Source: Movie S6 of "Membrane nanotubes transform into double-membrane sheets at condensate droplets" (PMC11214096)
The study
The authors use giant unilamellar lipid vesicles, a cell-free and protein-free model, filled with a dextran/PEG solution. Hypertonic (sucrose) deflation in a microfluidic trap makes the interior separate into PEG-rich and dextran-rich phases, and excess membrane is stored as thin nanotubes inside the vesicle, which can adhere to the liquid-liquid interface. They study the shapes this membrane takes.

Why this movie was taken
To view at super-resolution a site where several nanotubes meet, which the authors call a nanotube knot. It is one of two examples (S5 and S6). Single panel, 2D STED xy time series, about 4 × 4 µm, 50 nm pixels, 81 frames. The signal is the membrane dye ATTO-647N-DOPE, shown from black through red and yellow to white with rising intensity. The usual lipid mix is DOPC:DPPC:cholesterol 64:15:21; the mix and deflation step for this vesicle are not stated. Scale bar 1 µm. Playback is 15 frames per second; the real frame interval is not given.

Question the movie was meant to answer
How do the nanotubes and their meeting site behave over time, in shape, position and relation to each other?

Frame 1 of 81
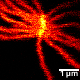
The lipid bilayer of a deflated vesicle is seen here where about a dozen of its nanotubes converge on a single site, the knot; the authors' caption calls this one bundle-like. As hypertonic sucrose draws water out, the vesicle has more membrane than its shrunken volume needs. In related PEG/dextran vesicles, the excess is stored as inward tubes, stabilised by spontaneous curvature attributed to unequal PEG adsorption on the two leaflets; when the membrane is only partially wetted, the tubes adhere to the liquid-liquid interface in a thin, crowded layer (PMC6465328). With no proteins present, any organisation must come from lipid, polymer and interfacial forces. The movie tests whether the knot holds its tubes together while they fluctuate.

At the start the knot is already formed. ATTO-647N-DOPE is most concentrated along a ridge about 1 µm long and a quarter of a micron wide, so the tubes meet along a line rather than at a point. Tubes are crowded on one flank, where they blur into a nearly continuous patch, and more splayed on the other, where some are dimmer, perhaps slightly out of focus. Two well-separated tubes leave the ridge's end in gentle curves. The extra dye signal means more membrane per area, but stacked tubes, fused lumens or a small membrane sheet could all produce it.

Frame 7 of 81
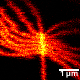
The knot travels about 0.9 µm as an intact unit, mostly in two quick shifts, one early and one at the end, with little net movement in between. The tubes move with it, and those reaching the field edge shift in the same direction by similar amounts. Much of this is therefore probably drift of the vesicle, the interface or the stage, rather than the knot sliding along its tubes.

Drift cannot explain the relative changes. The ridge tilts back and forth while staying about 1 µm long, the lone tube at its lower end straightens, and the tubes on both flanks spread and crowd again. This fits flexible, fluid-membrane tubes fluctuating thermally but held together at the knot. Movement during line scanning distorts some outlines.

Tubes now leave both ends of the ridge nearly along its axis, so the ridge may be one tube crossing the others, stacked or joined, which slightly weakens the membrane-sheet idea.

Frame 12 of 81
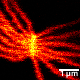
The knot stays joined while its tubes rearrange around it, as expected if the attachment is local and the free tube lengths are soft, fluid bilayer. The ridge mostly keeps its place and then shifts sideways by about 0.5 µm, largely over two frames, still about 1 µm long.

Drift alone explains this shift less well than the earlier ones. The lower tube bends, then slants because its knot end moves while its distant part ends up nearly where it began, so the knot has probably moved relative to at least some tubes. The tube at the ridge's other end leans over too, so the pair no longer continues the ridge in a straight line; one crossing tube remains possible, but would have to bend.

On the crowded flank, neighbouring tubes close into one unresolved band, then separate again. No lasting merger is visible, so this looks like reversible crowding rather than fusion. The opposite flank opens into several distinct strands, probably through thermal fluctuation along the interface.

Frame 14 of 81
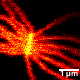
The knot pivots while its tubes fan independently, so it behaves as a flexible joint rather than a rigid hub. The ridge first leans slightly one way, then swings the other as its lower end moves about 0.4 µm and its upper end under 0.1 µm, yet it stays about 1 µm long. Drift alone would carry both ends equally.

The tube below the ridge moves sideways first and briefly sits offset from the ridge's end, which then comes back over it. That order could mean mechanical coupling, but line-by-line scanning could also create the offset. The ridge now meets this tube at a clear kink, making a straight crossing tube less likely.

On the splayed flank, the top two tubes diverge while the lower ones separate into distinct strands. On the crowded flank, lower tubes blur into one band as gaps open higher up, again suggesting sliding and crowding along the interface, although this latest blurring has not yet been seen to reverse.

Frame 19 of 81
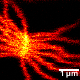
The knot keeps rocking while its tubes stay gathered, consistent with a pliable junction of fluid membrane. The ridge is nearly upright for two frames and then tilts strongly, its ends moving in opposite directions. It straightens in the last frame, when the upper end moves back about 0.3 µm and the lower end hardly moves. The net shift, about 0.2 µm, is shared by the lower tube and could be drift.

The band left blurred on the crowded flank reopens into strands at once, and tubes on the splayed flank crowd and then separate again. This strengthens the case for reversible crowding over fusion.

The topmost tube on the splayed flank kinks sharply for one frame (perhaps partly a scanning effect) and finally lies close to its neighbour before diverging about 1.5 µm from the knot. They may be touching or merely overlapping. On the opposite flank, two tubes bow apart and converge again far from the knot, so tubes can probably meet elsewhere too, though a joined lumen cannot be shown.

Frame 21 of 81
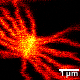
The knot keeps its tubes gathered while their free lengths fan apart, as expected if attachment is confined to the junction. It first shifts about 0.2 µm almost as a unit, possibly drift. Its ridge then tilts as its ends part sideways by roughly 0.1 µm each, the upper toward the splayed flank and the lower the other way, a turn that drift cannot produce. The ridge stays about 1 µm long, though its edges blur into a broader patch.

The crowded flank opens progressively from its far end inward into five or six strands, further evidence against lasting fusion there. The distant pair suspected of meeting reaches the field edge apart in the next frame, so that contact, if real, was probably temporary.

On the splayed flank, a sharply bent middle tube straightens and leaves its neighbour. The top two tubes now run as one band for about 0.9 µm before forking, closer to the knot than before. Partial unzipping, a sliding Y-junction or changing overlap could explain this. The lower tube buckles near its middle, perhaps exaggerated by line scanning.

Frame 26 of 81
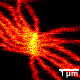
The knot stays joined while its tubes swap close neighbours, suggesting that contacts along the free lengths are weak and that only the junction holds persistently. On the splayed flank, the top two tubes part almost to the knot in the first frame, nearly close again, then separate clearly. The second tube finishes crowded against the third, forking from it about 1 µm out. Transient adhesion or overlap explains this better than a lasting Y-junction.

The ridge's upper end moves about 0.2 µm and its lower end about 0.4 µm, so the ridge ends nearly upright, still about 1 µm long. The lower tube repeatedly bows and straightens, so its earlier buckle was probably real bending rather than mainly scan distortion.

Crowded-flank strands blur together and partly reopen. Contrary to my temporary-contact reading, the distant pair converges again beside a dye-rich spot lasting several frames, so a recurrent contact or second junction is possible; overlap remains an alternative.

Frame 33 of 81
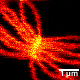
The knot keeps its tubes gathered while they rearrange, and contacts outside it again prove short-lived. Its ridge, still about 1 µm long, tilts, makes a roughly 0.25 µm sideways excursion that reverses in the next frame, stands nearly upright, then tilts again. The net shift, about 0.2 µm at both ends, could be drift.

On the splayed flank, the second and third tubes lose their earlier shared base, crowd together again and reopen, while the second later closes toward the first. This partner switching fits sliding or overlap better than fixed Y-junctions. The lower tube kinks sharply for one frame and straightens.

Crowded-flank tubes repeatedly blur and separate, ending in two broad bundles and a lower strand, divided by gaps reaching close to the knot. Whether this bundling lasts is still open.

The distant pair meets repeatedly near the field edge, twice at a dye-rich spot, with at least one apparent separation between. That favours recurrent contact or a mobile second junction partly outside the field, though overlap remains possible.

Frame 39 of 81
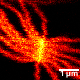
The knot keeps holding its tubes while they regroup along their free lengths, which answers the open question from frame 33: that bundling did not last. The broad gap between the two bundles closes in the next frame, the crowded flank then spreads into several strands, and by the end a different wide gap divides an upper pair from a lower band. Such quick exchange fits tubes sliding past or over one another, not fused lumens.

The ridge tilts, shifts about 0.2 µm sideways in one step with the lower tube, and finally swings upright as its ends move oppositely. Its length stays near 1 µm, so the junction again pivots without visibly loosening.

Splayed-flank tubes twice blur together and separate in the following frame. The distant pair converges again at a dye-rich spot, but ends clearly apart at the field edge, with the outer tube sharply bent. This favours recurrent contact or overlap, although a second junction that has moved out of view remains possible.

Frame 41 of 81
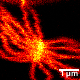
The knot stays joined as its tubes trade neighbours from one frame to the next, which again places the lasting attachment at the junction rather than along the free lengths. On the crowded flank, the upper pair noted at frame 39 splits. One tube probably leans toward the lower band while the other ends beside the lone tube above the ridge, which straightens. Lower down, a gap isolates the lowest strand for one frame; a bowed neighbour then lies against it. Splayed-flank tubes blur together, then reopen into clear strands, so this too looks like reversible crowding.

The ridge tilts in the first step, then shifts about 0.1 µm. It stays about 1 µm long but ends broader, perhaps through looser stacking or a tilt out of focus.

The distant dye-rich spot is back at the field edge in both new frames, with tubes converging on it and a faint strand alongside. Its return slightly strengthens the case for a mobile second junction, although overlap remains possible.

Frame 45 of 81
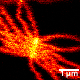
The knot holds its tubes while their contacts exchange partners within single frames, so binding along the free lengths still looks weak. On the splayed flank, the middle tubes blur into one band, then the second tube shares a base with the first. One frame later it is separated from the first by a wide gap and instead runs with the third, forking about 1 µm out. That is too fast and reversible to suggest fused lumens, although overlap could mimic contact. Crowded-flank tubes spread into strands, close up, partly reopen, then end as one broad lower band below two distinct strands; whether this band lasts is open.

The ridge's lower end moves first and its upper end follows. The net shift, about 0.25 µm at both ends, could be drift, but the lower tube's late swing of nearly 0.5 µm at the field edge is independent bending. The ridge becomes diffuse, then sharpens again, so the broadening at frame 41 was temporary. The distant pair meets at the dye-rich spot, parts and reconverges, favouring recurrent contact or overlap.

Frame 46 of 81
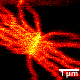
The knot turns as a pliable joint while its tubes regroup again, which settles the question left at frame 45: the broad lower band on the crowded flank did not last. Away from the knot it reopens into several strands within one frame, just as the two distinct strands above it crowd together, so reversible sliding or overlap again explains this better than fusion.

The whole ridge shifts about 0.2 µm, and tubes on both flanks move the same way, so drift may contribute. Its ends also part sideways, increasing its tilt, which drift cannot produce; its length stays near 1 µm.

On the splayed flank, the second and third tubes keep their shared base, so contacts can outlast a single frame. Below them, the blurred band separates, and the third tube meets its lower neighbour beyond a gap, which suggests touching or crossing away from the knot. The lower tube swings back about 0.25 µm at the field edge. The distant pair still converges at the dye-rich spot, although its outer tube bows strongly.

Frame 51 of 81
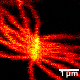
The knot still holds its tubes while their free lengths fan out, and now one tube shows how independently each can move. The lowest tube of the crowded flank lies in the blurred band until frame 48, then swings away by frame 49, leaving a gap that reaches almost to the ridge's lower end. It bows, then straightens, and stays isolated for three frames, so it was probably only crowded against its neighbours, not fused to them.

On the splayed flank, the shared base of the second and third tubes parts within one frame. The second closes toward the first, the flank opens into five or six strands, and the middle tubes finally crowd into a band while the first stands apart. Whether that band lasts is open.

The ridge, still about 1 µm long, tilts strongly and then rights itself in the final step as its ends move oppositely sideways; a shared shift of just under 0.2 µm could be drift. The distant dye-rich spot recurs, leaving contact or overlap unresolved.

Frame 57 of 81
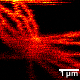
The knot probably shifts through the focal plane here, revealing that its membranes sit at different heights. At frames 52-53 the ridge, the lower tube and the lowest crowded-flank tube stay distinct while the splayed and upper tubes fade. At frame 57 the reverse holds: upper and splayed tubes are clear, while the ridge and lower tubes dim. Tubes draped over a curved liquid-liquid interface could produce this. Jagged scan lines accompany the changes, suggesting jolts to the vesicle or stage, so the dimming is not evidence that the knot dissolved; tubes still converge there.

In focus, the ridge narrows to a bent line about 1 µm long that leads into the lower tube, mildly reviving the idea of a bent crossing tube. It broadens again at frame 54, so earlier broadening was perhaps defocus rather than loosening.

The splayed-flank band from frame 51 reopens into strands by frame 55, again reversible crowding. By frame 57 the first two tubes there run close together.

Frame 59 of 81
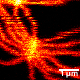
The knot comes back intact after fading, which supports the focus explanation from frame 57: its membrane left the focal plane and did not come apart. The ridge, lower tube and lowest crowded-flank tube are dimmest at frame 58, then sharpen together at frame 59 in nearly their old places, with the ridge again about 1 µm long. Jagged scan lines just above the knot suggest that another jolt may have restored focus.

Far from the knot, the dye-rich spot at the field edge, probably the recurrent one, stays put in both new frames. It outshines the knot, and several tubes meet there, including two from the crowded flank and one running off sideways. That strengthens the case for a second junction, although stacked tubes could look the same.

On the splayed flank, the first two tubes share a base for about 1.3 µm, then part almost to the knot in one frame, again suggesting weak contact or overlap. Middle crowded-flank tubes close into a dense band.

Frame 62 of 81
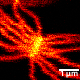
The knot pivots while staying joined, and its tubes exchange neighbours again. The ridge is nearly upright at frames 60-61, then tilts strongly at frame 62 as its upper end moves about 0.3 µm toward the splayed flank. Its lower end moves slightly the other way, so drift alone cannot explain the turn; its length stays near 1 µm.

On the splayed flank, the second and third tubes crowd into one band, part, then take opposite partners: the second approaches the first, while the third shares a base with the tube below and forks from it. The crowded flank's dense band reopens into strands at frame 60. Both changes fit weak contact or overlap rather than fused lumens.

At the field edge, the upper pair still converges at the dye-rich spot, even as its outer tube bows widely. That favours a lasting second junction, but the spot has shrunk against the edge and its sideways strand has dimmed, probably by leaving focus or view, so overlap remains possible.

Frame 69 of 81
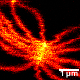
The knot stays joined and pivots while its tubes separate and regroup. The ridge first rights itself as its ends move about 0.2 µm in opposite sideways directions. After frame 67 it shifts, then tilts again as the upper end moves further, so drift cannot explain all the motion; its length stays near 1 µm.

On the splayed flank, the first tube leaves the band it formed with the second by frame 64, swings about 0.5 µm at the field edge, and remains apart, finally kinking near the knot. The second and third crowd together, then fork and separate. Crowded-flank strands open at frame 65 and repeatedly close and reopen, so weak contact or overlap still fits better than fusion.

The dye-rich spot fades at frames 67–68 and is strong again at frame 69, about 0.5 µm farther from the knot than at frame 62. Most of that gain comes from the knot, which has moved about 0.4 µm away, while the visible part of the spot has shifted only about 0.15 µm. The two sites are therefore not rigidly linked, but slack in the bowed tubes between them would allow this, so it neither supports nor excludes a second junction; the field edge also cuts the spot.

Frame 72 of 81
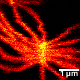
The knot pivots as a compliant joint while its tubes change neighbours, so lasting attachment still appears confined to the junction. The ridge first rights itself as its ends move oppositely sideways, which drift cannot explain. It then shifts toward the splayed flank by up to 0.2 µm and partly back, ending nearly upright and still about 1 µm long.

On the crowded flank, a tube leaves the main band and drops toward the isolated lowest tube at frame 70. The two crowd together at frame 71, then part at their far ends by frame 72. Meanwhile the tube above the band is absorbed into it, then separates again. On the splayed flank, the second and third tubes blur together and reopen within a frame. Such exchange again fits weak contact or overlap rather than fused lumens.

The distant dye-rich spot stays near one place for all four frames, with the upper pair converging there and a faint sideways strand visible again. That modestly revives a second junction, though overlapping tubes remain possible.

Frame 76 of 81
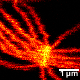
The knot stays joined and pivots while its tubes keep exchanging neighbours, still consistent with lasting attachment only at the junction. By frame 74 the ridge's upper end has moved about 0.35 µm toward the splayed flank and its lower end about half as far, increasing the tilt. The ridge stands upright at frame 75, then tilts again. Drift may carry the whole knot but cannot turn it, and its length stays near 1 µm.

The crowded flank opens into separate strands at frame 73, closes into a dense band over two frames, then reopens at frame 76. By then the tube just below the band has joined it, and the inner tube of the upper pair meets its top strand about 0.8 µm from the knot, a new contact or overlap. Middle splayed tubes likewise blur together at frame 75 and separate in the next frame, against lasting fusion there.

The distant dye-rich spot is inconspicuous at frame 74, returns, then dims as the upper pair enters the field edge apart, weakening the fixed second-junction idea again, although focus changes or movement out of view could contribute.

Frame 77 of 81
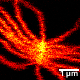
The knot moves almost as a unit while its tubes regroup around it, so again only the junction holds persistently. Both ends of the ridge shift about 0.3 µm toward the crowded flank and upper tubes, with length and tilt nearly unchanged. The lower tube follows, so this step could be mostly drift.

Contacts on the crowded flank do exchange. The tube that had joined the band's lower side splits off again, while the strands above it close into a dense band. The inner tube of the upper pair swings toward that flank, yet the gap beside the top strand now reaches to about 0.5 µm from the knot; the new contact at frame 76 was loose or only overlap. Its outer partner bows about 1 µm away before both converge again at the field edge, with no strong dye-rich spot, leaving a second junction unresolved.

On the splayed flank, upper middle tubes crowd together as a gap opens below them, and the first tube bends near its base, probably passive flexing as the knot shifts.

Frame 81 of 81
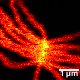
The knot ends the movie as it began, a persistent but pliable junction whose tubes regroup around it. At frame 79 the ridge swings upright as its upper end moves about 0.25 µm toward the crowded flank and its lower end slightly the opposite way; at frame 80 it leans a little past upright. By frame 81 it has tilted back, still about 1 µm long.

The inner tube of the upper pair meets the top crowded-flank strand about 1 µm from the knot at frame 78, and the two fork or run as one band until the end. That contact or overlap may not last, since middle splayed tubes and crowded-flank strands again blur and reopen. The splayed flank's first tube kinks, straightens and swings toward its neighbour.

The outer tube loses its bow and lies nearly parallel to its partner. They reach the field edge apart without a strong dye-rich spot, so a fixed second junction within view is unlikely. Thermal bending of soft tubes held together at one site explains most of this, though the images cannot show whether the tubes share lumens or are merely stacked there.

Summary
Deflation leaves the vesicle with more membrane than its shrunken volume needs. In related PEG/dextran vesicles, the excess is stored as nanotubes that can adhere to the liquid-liquid interface in a thin, crowded layer (PMC6465328). Here, about a dozen tubes already converge at frame 1, along a dye-rich ridge about 1.1 µm long. The real frame interval is not given, so only frame numbers can be used. The knot is displaced early (about 0.9 µm over frames 1–7, partly through probable drift), then repeatedly shifts, tilts and rights itself until frame 81 without visibly coming apart. Thirteen or fourteen tubes can be counted around it whenever they are well spread (for example frames 20, 49, 62, 79), so no tube is seen to join or leave. The free tubes bow, kink, crowd and separate, often between consecutive frames, as expected of soft fluid bilayer under thermal agitation, though jolts and line scanning add some motion. Dimming at frames 52–58 and recovery at frame 59 probably reflect focus changes; the companion knot in Movie S5 fades and returns in the same way. With no proteins present, lipid, polymer and interfacial forces must suffice to keep the tubes gathered.

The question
The movie answers this partly. It shows clearly that the meeting site persists as a pivoting line junction: the ridge keeps a nearly constant length in focused frames (for example 1, 21, 45, 62, 81) while it tilts, with its ends moving oppositely into frames 17, 46, 51 and 79, which drift cannot produce. This agrees with the authors' caption, which says such knots stay tightly bound and could not come apart. Tubes keep converging there but change neighbours along their free lengths, as on the splayed flank at frames 21, 45 and 62. Bands reopen, for example from frame 45 to 46, favouring weak contact or overlap over fusion. The movie does not show how the knot forms, whether lumens connect, or true rates, and drift and focus changes limit absolute positions.

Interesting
First, when the tubes are best resolved, about six leave each flank and one leaves each end of the ridge. That matching number suggests, as a guess, that some six tubes pass side by side through the knot and are crossed by one more tube running along the ridge; packing of the six could then set the ridge's length. Movie S7 shows a similar layout, with loops meeting both sides of a bright bar about 1.5 µm long that continues into one tube at each end. A small sheet or fused tubes remain possible here. The geometry is fairly certain, its cause is not. The caption of Movie S8 reports that 3D STED could not resolve gaps inside a knot, so photobleaching one tube and watching dye recovery would be a better test of membrane continuity; a lumenal tracer could test shared lumens.

Second, a distant dye-rich spot recurs where the upper pair converges (frames 45, 59, 62), but is not prominent at frame 81. It is brightest at frames 58–59, around the time the knot leaves focus, so some of its waxing and waning may be focus, and the field edge cuts it. It could be a second junction, a sliding contact or overlap. I have low confidence; a larger field with z-stacks would help.

Third, ridge and splayed tubes fade at different times (frames 52–59), so the knot probably spans several heights, perhaps on a curved interface. Confidence is moderate; fast volumetric imaging with a labelled polymer phase would locate the membranes relative to the interface.

